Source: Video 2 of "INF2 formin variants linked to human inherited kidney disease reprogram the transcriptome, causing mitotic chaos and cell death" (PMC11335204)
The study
INF2 is a formin that polymerizes actin; mutations in it cause focal segmental glomerulosclerosis. The authors express normal or disease-linked INF2 in cultured renal epithelial cells and human podocytes and examine the effects on the cells, including their division.

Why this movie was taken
To follow endoplasmic reticulum (ER) membranes and F-actin live in a mitotic cell expressing the disease variant INF2 L76P. The cells are MDCK (canine kidney epithelium) stably expressing the ER marker GFP-sec61. Four panels: top left, merge (GFP-sec61 green, L76P apparently red, SiR-actin apparently white/grey); top right, GFP-sec61; bottom left, INF2 L76P (apparently the Cherry fusion); bottom right, SiR-actin (F-actin). DNA and microtubules are not labelled. Author-drawn arrowheads may appear to mark regions of interest. The printed clock runs from 00:00 to 01:22 over 42 frames, about 2 units per frame; its units are not stated, probably h:min. Scale bar 5 µm.

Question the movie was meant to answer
How are ER membranes and F-actin distributed, relative to the spindle region, over time in a mitotic cell expressing INF2 L76P?

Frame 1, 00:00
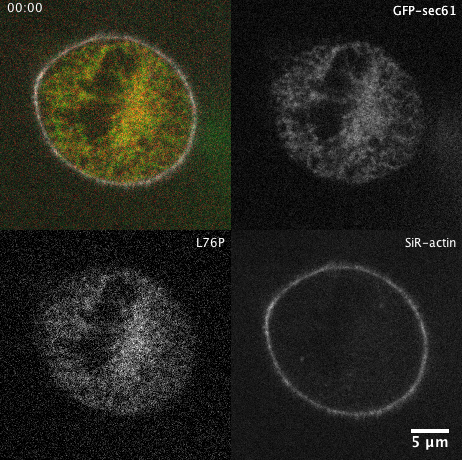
This is a dividing MDCK kidney epithelial cell expressing INF2 L76P. INF2 normally nucleates and elongates actin filaments while contacts between its N-terminal DID and C-terminal DAD domains restrain it. L76P lies in the DID and, from other work, is thought to weaken that restraint, so formin activity may be excessive or misplaced. In normal mitosis, cortical actomyosin rounds the cell and supports spindle positioning, while most ER is cleared from the chromosomes and spindle interior. The movie asks whether both arrangements hold here.

The cell is already rounded, about 20 µm across, with F-actin concentrated in a thin, continuous cortical shell. SiR-actin shows little filament assembly inside, only a few faint puncta, so any excess formin activity has not produced an obvious internal network in this plane. GFP-sec61 marks a meshwork of ER filling the cytoplasm and massed beside off-centre, irregular ER-poor pockets. L76P is enriched where the ER is dense and sparse in the same pockets, consistent with ER association, though its signal is noisy.

The pockets probably hold chromosomes or spindle, but without DNA or microtubule labels this is inference. An ER strand running between them could mean membrane has invaded a disorganised spindle region, or that this optical plane cuts an irregular chromosome mass. No furrow is present, so the cell has not begun cytokinesis.

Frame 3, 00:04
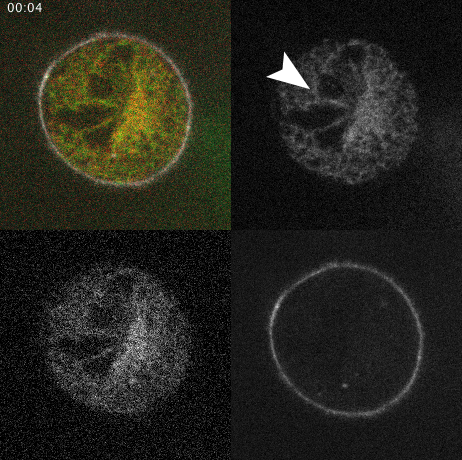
ER membranes are now partitioning the presumed chromosome and spindle region. The single strand seen at the start persists and sharpens, and a second forms below it from short spurs that appeared inside the lower pocket at 00:02. GFP-sec61 now outlines several separate ER-poor pockets, including an elongated one reaching toward the cortex. The authors' arrowhead points to the upper pocket and its ER border, and they read this area as mitotic spindle invaded by ER; that reading cannot be tested here without a spindle or DNA label. The strand's persistence favours real membrane between the pockets over a chance optical cut, though rotation of the region through the plane could still contribute.

Both strands fan out from the dense ER mass, so membrane may be extending along microtubules or filling gaps between scattered chromosome groups; neither is labelled. L76P follows the strands faintly, as expected for an ER-associated pool, but SiR-actin shows no matching filaments, so detectable local actin assembly does not accompany these membranes. The actin cortex stays continuous, and the cell becomes slightly narrower and rounder, consistent with maintained cortical tension. There is still no furrow.

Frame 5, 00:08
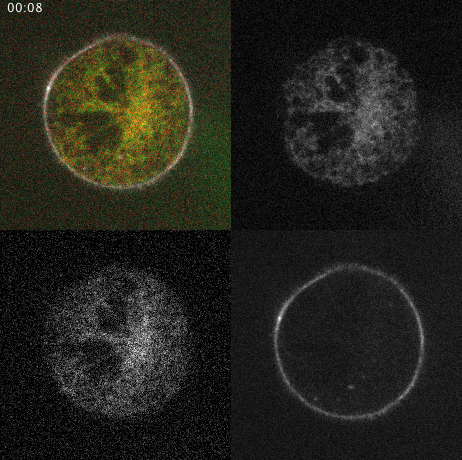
The ER partitions inside the presumed chromosome and spindle region are being remodelled within minutes rather than steadily subdividing it. The lower strand is gone by 00:06, leaving a larger ER-poor pocket that remains at 00:08. The central strand persists beside the dense ER mass, and a short GFP-sec61 spur now projects into the upper pocket. Membranes could be retracting and extending as microtubules or chromosomes move, although a turning spindle region could also carry strands in and out of this optical plane.

L76P now marks the central strand more distinctly, strengthening the case that the variant resides on this ER. SiR-actin still shows no filaments along it, so any actin made there is too sparse or short-lived to detect.

The actin cortex remains closed, with F-actin still richest on the flank nearest the pockets. The cell is now almost circular in this plane, about 19.5 µm across, as expected for a cortex pulling evenly around a mitotic cell. No furrow or elongated anaphase shape appears.

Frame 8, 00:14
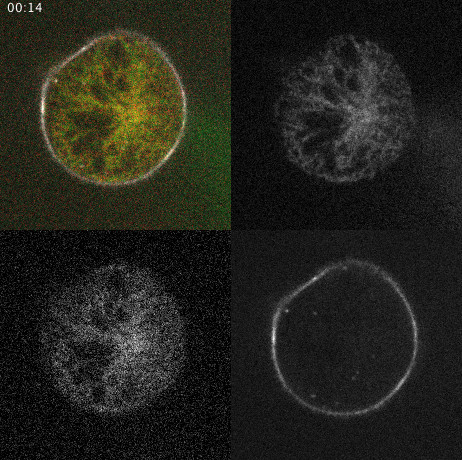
The ER is reorganising from a mass with a few partitions into a radial array. By 00:14, GFP-sec61 strands converge on a dense focus near the cell centre and spread between smaller, wedge-like ER-poor pockets. The central strand has tilted and lengthened toward the cortex, the upper pocket has broken into small gaps, and new strands cross the lower pocket's outer part. This pattern fits membranes aligned along an astral microtubule array, probably around a spindle pole, and strengthens the microtubule idea over passive filling. Only one focus is evident, but a second pole could lie outside this plane.

L76P is concentrated at the focus and faintly follows the larger strands. SiR-actin shows only scattered, changing puncta, with no radial filaments, so actin is an unlikely scaffold for this array.

The actin cortex flattens progressively on one flank from 00:10, making a corner by 00:14. Locally uneven tension or an unlabelled neighbour could cause this; one-sided flattening without ingression is not a cleavage furrow.

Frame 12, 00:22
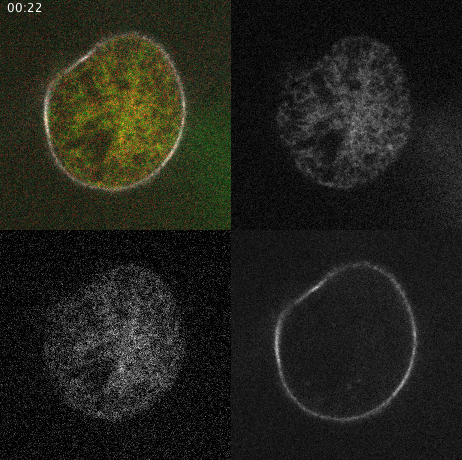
The ER is losing its radial order and returning to a more even meshwork. The dense focus and its spokes hold through 00:18, but by 00:20 the focus broadens, and at 00:22 short, tangled GFP-sec61 strands fill most of the space once divided into wedges. One large ER-poor pocket survives beside the dense ER, with smaller gaps elsewhere, and the membrane-poor space as a whole lies closer to the cortex than at 00:14. Microtubules holding the ER in spokes may have reorganised, or the presumed pole may have tilted out of this plane; the array's loss within a few frames fits either. L76P follows the same course, spreading from the focus but still lining the remaining pocket, and SiR-actin again shows no internal filaments.

The flattened cortex now bends inward very slightly, by no more than about 0.4 µm. F-actin is concentrated at the two ends of this stretch, while the bend between them is faint and blurred, probably because the cortex slopes through the plane there. A furrow would be expected to gather actin at its deepest point, so uneven tension or pressure from an unlabelled neighbour fits better. The cell also begins to lose its roundness, with its long axis now about 1.2 times its short axis, but no second indentation or separation of two halves appears.

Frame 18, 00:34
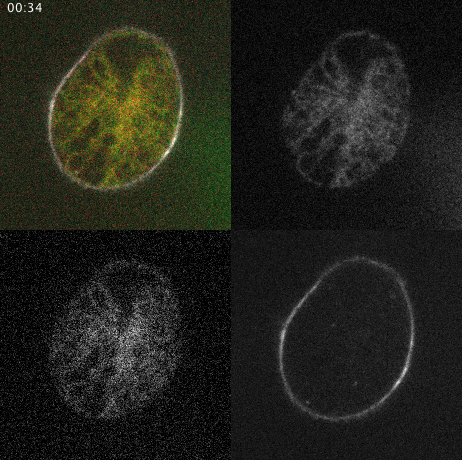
The ER is being drawn back into long, oriented strands, so the disorder at 00:22 was temporary. By 00:24 GFP-sec61 condenses again into a dense central band, and an ER-poor pocket reopens under the cortex at the end of the cell away from the persistent pocket, where a smaller gap had lain before it filled at 00:20–00:22. It widens into a wedge by 00:34. The older pocket enlarges until about 00:28, then is split by parallel strands running toward the cortex. ER-poor regions now flank a dense ER core, the reverse of the usual arrangement in which ER surrounds a central spindle. Scattered chromosomes or a misplaced spindle could produce this, as could tilting through the plane. A multipolar spindle is a good candidate because pathogenic INF2 fragments centrosomes and yields multipolar spindles in renal epithelial cells [PMC11589041], but no pole is labelled here.

L76P concentrates in the core and edges the new wedge, still without matching F-actin filaments.

The cell lengthens from about 1.2 to 1.3 times its width. Its inward bend relaxes; F-actin fades at the two ends of that stretch and fills in between them, while the opposite flank stays bright. This argues against an early furrow and favours shifting cortical tension or changing outside contact.

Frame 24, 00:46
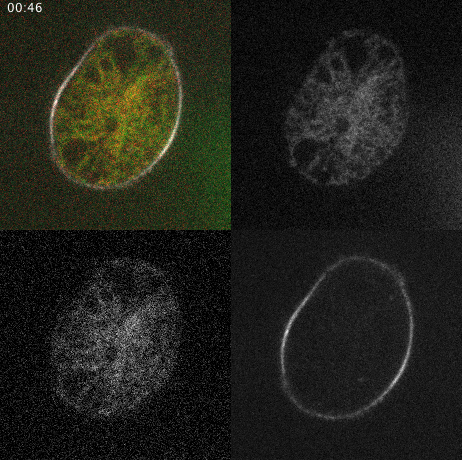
ER membranes are closing over the middle of the cell, leaving the membrane-poor space near the cortex. GFP-sec61 first condenses into a sharp central band at 00:36, with the pocket beside it open. By 00:40 a transverse ER strand cuts that pocket into small inner gaps and an outer compartment. By 00:46 one small inner gap remains, a larger pocket lies against the cortex, and strands subdivide the wedge at the opposite end. The core tilts as this happens, so spindle rotation or movement through the plane could contribute. Scattered chromosomes could occupy the peripheral pockets, but this is a guess.

L76P follows the tilting core, still without matching F-actin filaments. An F-actin spot at a cortical corner appears at 00:36 and fades by 00:44–00:46, suggesting brief local assembly or contraction. Cortical F-actin remains richest on two opposing flanks, along the sides of a cell now about 1.4 times longer than wide. Neither flank ingresses and the cell is still widest near its middle, so this lengthening is not an anaphase with furrowing. A wild-type INF2 cell filmed in the same study with the same clock goes from prophase to anaphase by 00:22, which fits a clock in h:min. This cell has been in mitosis at least twice as long without dividing, consistent with mitotic delay, though its own mitotic entry was not seen.

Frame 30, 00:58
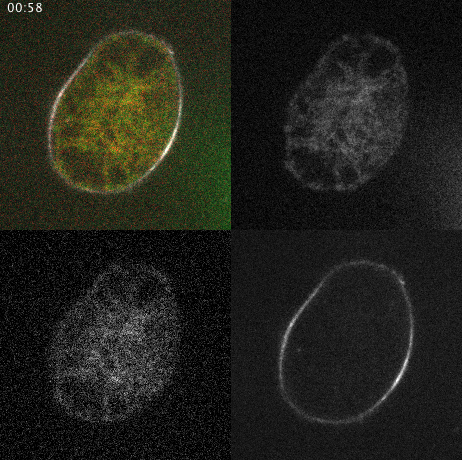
The ER is gathering into a broad core, while membrane-poor compartments become confined to the cell periphery. The last inner gap closes by about 00:50, and through 00:54 GFP-sec61 strands run from a dense focus to the cortex, separating pockets like spokes. By 00:58 the focus has loosened into a wide meshwork, some spokes are lost and the pockets at both ends are larger. This renewed radial order supports ER alignment along microtubules, probably astral, although tilting through the plane could contribute. A thin ER rim lies between the pockets and the cortex, so they are enclosed by membrane in this plane. In DNA-labelled L76P cells from the same study, most chromosomes in mitosis lie in ER-poor space, but much of that space holds none. These pockets may therefore hold displaced chromosomes, spindle or neither.

L76P concentrates at the focus around 00:52, then spreads with the core, again without internal F-actin filaments. The F-actin spot returns at the same cortical corner by 00:50 and persists, suggesting a recurring site of assembly or contact rather than one brief event. Neither flank ingresses, so cytokinesis is still not evident.

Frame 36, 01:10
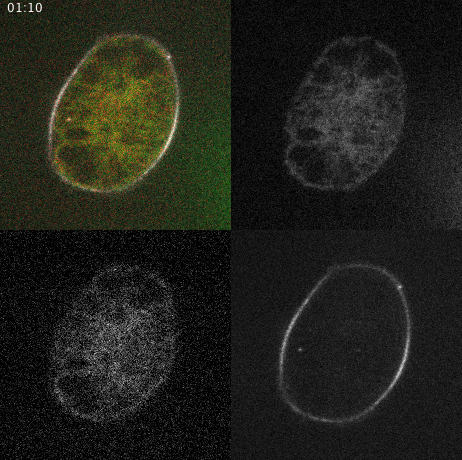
The ER keeps its layout of a dense core ringed by membrane-poor pockets, while the bridges between those pockets come and go. Between 01:00 and 01:06, GFP-sec61 strands cross from the broad core to the cortical ER rim and separate a row of pockets around one flank and both ends. By 01:10 several strands have faded and neighbouring pockets have merged, while one ER bridge still divides two pockets. The core itself stays a meshwork and does not return to the spoked array of earlier phases.

From about 01:04 the core contains two dense ER foci, roughly 6–7 µm apart, each facing one end of the cell. L76P is concentrated at both, most clearly at 01:08. Two or more microtubule-organising centres could gather ER this way, but no pole is labelled and out-of-plane foci may exist, so their number is a guess. A shifting optical plane could also contribute.

L76P otherwise stays with the ER core and rim. A faint internal F-actin punctum brightens by 01:02 and then remains nearly stationary among the peripheral ER. Without a matching L76P focus, it cannot be attributed to the formin; it may be a small actin patch. F-actin also brightens again at the recurrent cortical spot by 01:08, while one actin-rich flank dims. The cortex stays closed, with no furrow.

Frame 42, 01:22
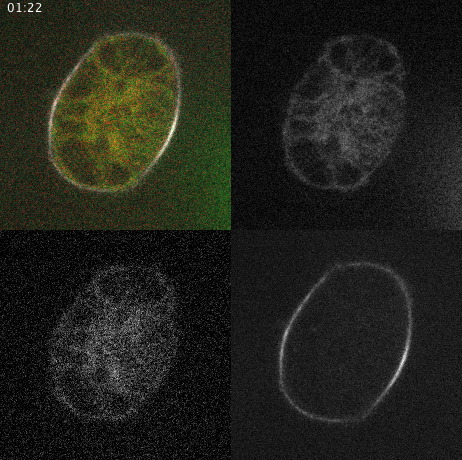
The core-and-pocket layout persists to the end, with bridges reforming between the peripheral pockets that had merged at 01:10. GFP-sec61 strands sharpen from about 01:16, and by 01:22 they cross from the broad core to the cortical ER rim, dividing a row of pockets along one flank and at both ends. A pocket reopens at one end from about 01:16, near where one lay at 01:04, and is again bounded by membrane. These bridges could follow microtubules or be membrane left between pockets; the core shows no clear spokes, so this is not a return of the radial array, and tilting through the plane remains possible.

Of the two foci in the core, the one nearer that end becomes the denser from about 01:12, and L76P is strongest there by 01:22, while the other loosens. Neither has matching F-actin. The internal actin punctum fades by 01:16, flickers back at 01:18 with a second faint one nearby, and is nearly lost at the end, so it was transient or left the plane. The cortical spot also disappears.

F-actin remains a closed cortical shell, richest on two flanks, with no furrow. Recording ends with ER occupying the cell centre and no division after 82 min, consistent with mitotic delay, although neither mitotic entry nor the outcome is seen.

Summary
In mitosis, cortical actomyosin normally rounds the cell while ER is largely cleared from chromosomes and spindle. In this L76P-expressing MDCK cell the cortex holds, but the ER never settles into a stable bipolar layout. At 00:00 ER surrounds off-centre, membrane-poor pockets, probably chromosome or spindle territory. Strands crossing these pockets form and disappear within minutes (00:04–00:08). The ER is radial around one focus at 00:14–00:18, relaxes into a meshwork at 00:22, and regains radial order by 00:36 and through most of 00:44–00:56. One change is lasting: membrane-poor space moves from about 5 µm to 2–2.5 µm below the cortex, mostly before 00:40, and ER fills the centre. After that, bridges between peripheral pockets come and go, and two ER foci rich in L76P appear in the core from about 01:04. L76P follows the ER closely throughout. F-actin stays in a closed cortical shell. The cell is roundest at 00:08, becomes oval by about 00:50 (1.4 times longer than wide) and concentrates F-actin on its two long flanks. No furrow or division appears in 82 min. A wild-type INF2 cell in the same study goes from prophase to anaphase in about 22 min on the same clock, so mitotic delay is likely, though entry and outcome are not seen.

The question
The movie answers this partly. ER crosses the presumed spindle region (00:00, 00:08), then occupies the cell centre with ER-poor pockets outside it (00:34, 00:58, 01:22). F-actin is almost entirely cortical, with only faint, transient internal puncta and no detectable network in the pockets, where even the weak diffuse SiR-actin signal is lower early on. The authors read this as ER, but not F-actin, invading the spindle. That fits their account that pathogenic INF2 fragments centrosomes, makes multipolar spindles and delays mitosis, during which ER invades the spindle space and envelops scattered chromosomes [PMC11589041]. This movie alone cannot show it, because DNA and microtubules are unlabelled and the cell may turn through the plane. The study's wild-type cell, once its spindle has formed, keeps INF2-positive membranes outside it, but ER itself is not labelled there and it is one cell, so attribution to L76P needs more controls.

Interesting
1. Radial ER order appears, is lost and returns (00:14, 00:22, 00:36, 00:50), and two foci are seen late (01:08). Unstable or multiple microtubule-organising centres, or a rocking spindle, could drive this. I am confident the pattern changes, but unsure of the cause. Volumetric imaging with tubulin, centrosome and DNA markers, plus low-dose nocodazole, would test it.

2. ER-poor pockets end up at the periphery, enclosed between the core and a thin cortical ER rim (00:58, 01:22). In the study's DNA-labelled L76P cells most mitotic chromosomes lie in ER-poor space, yet DNA fills only about a third of it, so these pockets may hold chromosomes, spindle or neither. In other cells, chromosomes ensheathed by ER delay mitosis and favour micronuclei [PMC9066052]. Enclosure in this plane is fairly clear; the contents are a guess. DNA and kinetochore labels, followed through mitotic exit, would test this.

3. L76P-rich ER has no matching F-actin, while cortical F-actin becomes uneven on two flanks as the cell turns oval. The L76P signal is not leakage from GFP, since a GFP-positive neighbour is absent from it. The formin may act through sparse filaments, at the cortex, on microtubules, or earlier, on centrosomes before mitosis; neighbour contact could instead shape the cortex. I am moderately confident in the mismatch, given SiR-actin's limits. An actin-polymerisation-dead L76P mutant, a second actin probe and isolated cells would separate these possibilities.

